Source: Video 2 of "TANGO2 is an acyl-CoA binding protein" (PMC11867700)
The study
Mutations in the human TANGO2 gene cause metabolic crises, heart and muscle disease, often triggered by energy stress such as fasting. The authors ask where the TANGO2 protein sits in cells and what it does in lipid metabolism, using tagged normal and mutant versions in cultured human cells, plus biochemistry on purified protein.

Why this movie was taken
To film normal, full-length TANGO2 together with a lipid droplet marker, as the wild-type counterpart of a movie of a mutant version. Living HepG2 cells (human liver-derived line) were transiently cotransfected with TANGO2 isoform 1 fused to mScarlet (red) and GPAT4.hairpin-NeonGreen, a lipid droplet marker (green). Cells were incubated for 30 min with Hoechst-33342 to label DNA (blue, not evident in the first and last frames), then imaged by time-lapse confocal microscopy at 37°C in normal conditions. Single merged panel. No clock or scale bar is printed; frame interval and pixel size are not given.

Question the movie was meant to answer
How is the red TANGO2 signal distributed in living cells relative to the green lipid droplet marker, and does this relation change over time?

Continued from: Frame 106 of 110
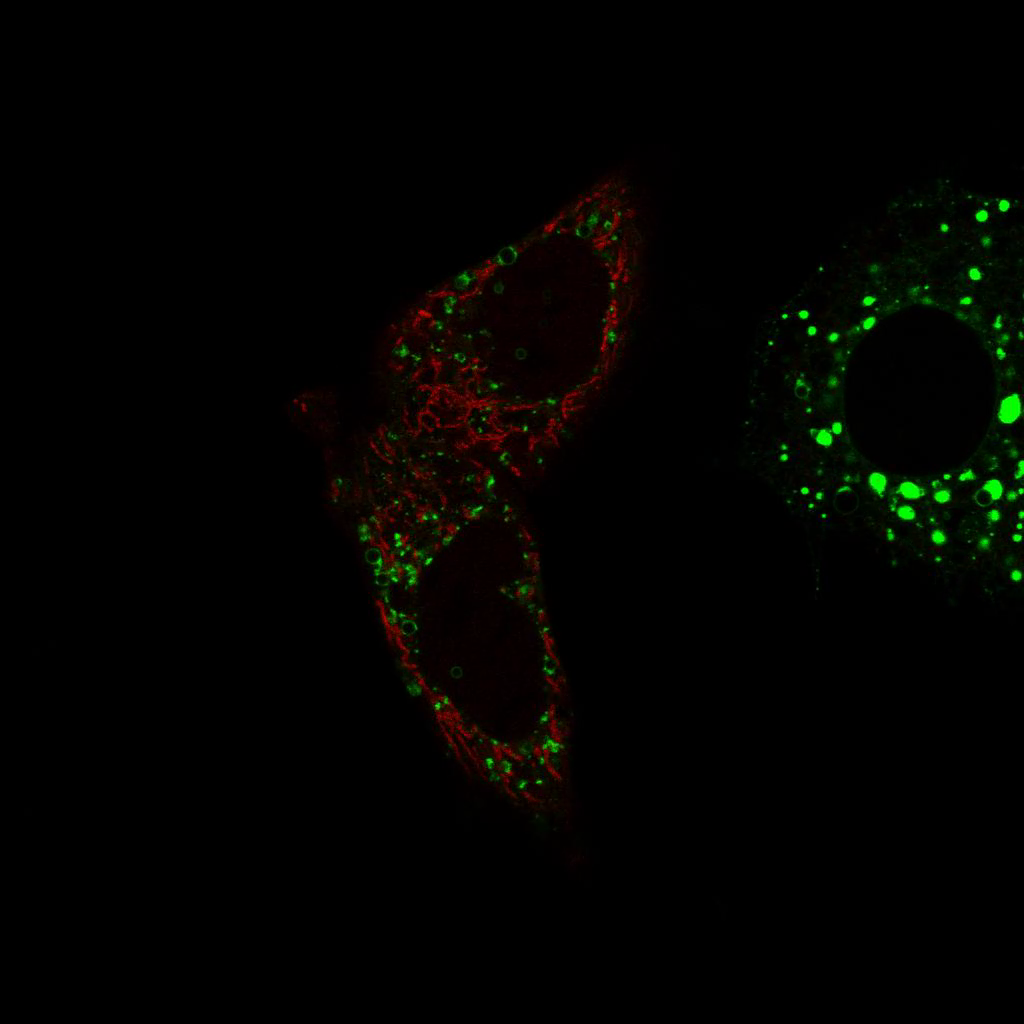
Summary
HepG2 cells store neutral lipid in droplets, which the GPAT4 hairpin marks by entering their surface monolayer. In other work, mitochondria burn fatty acids released from such stores. In the two adjoining cells, TANGO2 occupies a thread network that strongly resembles mitochondria, with droplets lying in its gaps (frame 1). Threads beside the upper nucleus align by frame 31, partly curve again by 46, open into a mesh by 61, loop by 76, unfold by 91 and curve again by 106. Motor pulling and bending probably drive this reversible remodelling; the network never collapses. Only 22 distinct images are shown, each held for five frames, so single fissions or fusions cannot be followed, and elapsed time is unknown.

Droplets move less than threads: roughly three quarters of hairpin spots stay close to their places between successive notes, and most large rings barely move. In the TANGO2-poor cell, a weakly coated ring moves toward neighbouring bodies by frame 31 and on toward the nucleus by 46, retreats by 61 and farther by 76, approaches the nucleus again by 91 and retreats by 106. Its outline is narrower when near the nucleus and wider when farther away, which suggests movement in depth.

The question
Wild-type TANGO2 lies mainly on mitochondria-like threads, beside droplets rather than around them, and this relation does not visibly change. TANGO2 signal at the resolved droplet rims is generally no higher than in the cytoplasm around them. Its pixel-by-pixel correlation with the hairpin stays near 0.14 throughout. In the companion film of the mutant, one cell instead carries large bodies filled with both signals, so such overlap would have been seen here. The movie therefore answers clearly that TANGO2 does not build up on large droplets in these two unstressed cells.

It answers only partly whether the organelles touch functionally: small droplets are near the resolution limit, contacts are not tracked, and weak or brief TANGO2 binding could be missed. Mitochondrial identity is inferred from shape here, but the same construct overlapped a mitochondrial marker strongly in HepG2 cells and was enriched where mitochondria lie against droplets and ER (PMC10042531). Fasting was not tested.

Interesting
A cluster of small droplets beside the upper nucleus keeps nearly the same arrangement throughout while TANGO2-bearing threads re-form around it. The threads may cage it, or contact sites may tether it. Confidence is high that it persists, low on the cause; a contact-site reporter and microtubule disruption would separate these.

Small hairpin-coated rings overlie both TANGO2-expressing nuclei and stay nearly fixed throughout. They could be nuclear droplets, a small population in HepG2 cells and hepatocytes (PMC5268491), or cytoplasmic droplets trapped in nuclear folds. Confidence is high that they persist, low on location; z-stacks with a nuclear envelope marker would decide.

The TANGO2-poor cell carries large, saturated hairpin bodies, whereas its neighbours carry mostly thin rings and small droplets. Low TANGO2 alone is unlikely to explain this, because a TANGO2-poor cell in the companion film has mostly thin rings; high hairpin expression is a simpler explanation. TANGO2 loss does enlarge droplets in other work (PMC10042531). Confidence in a TANGO2 effect here is low; a neutral-lipid dye, matched hairpin levels and TANGO2 knockout with rescue would test it.

The nuclei of the TANGO2-expressing cells carry a faint, nearly even TANGO2 signal that the other nucleus lacks. It does not fade away from the rim and leaves darker patches, perhaps nucleoli, so a soluble pool or cleaved mScarlet is likelier than out-of-focus light. Confidence is high that the signal exists, low on whether it is intact TANGO2; fractionation with blotting and photobleaching would tell.

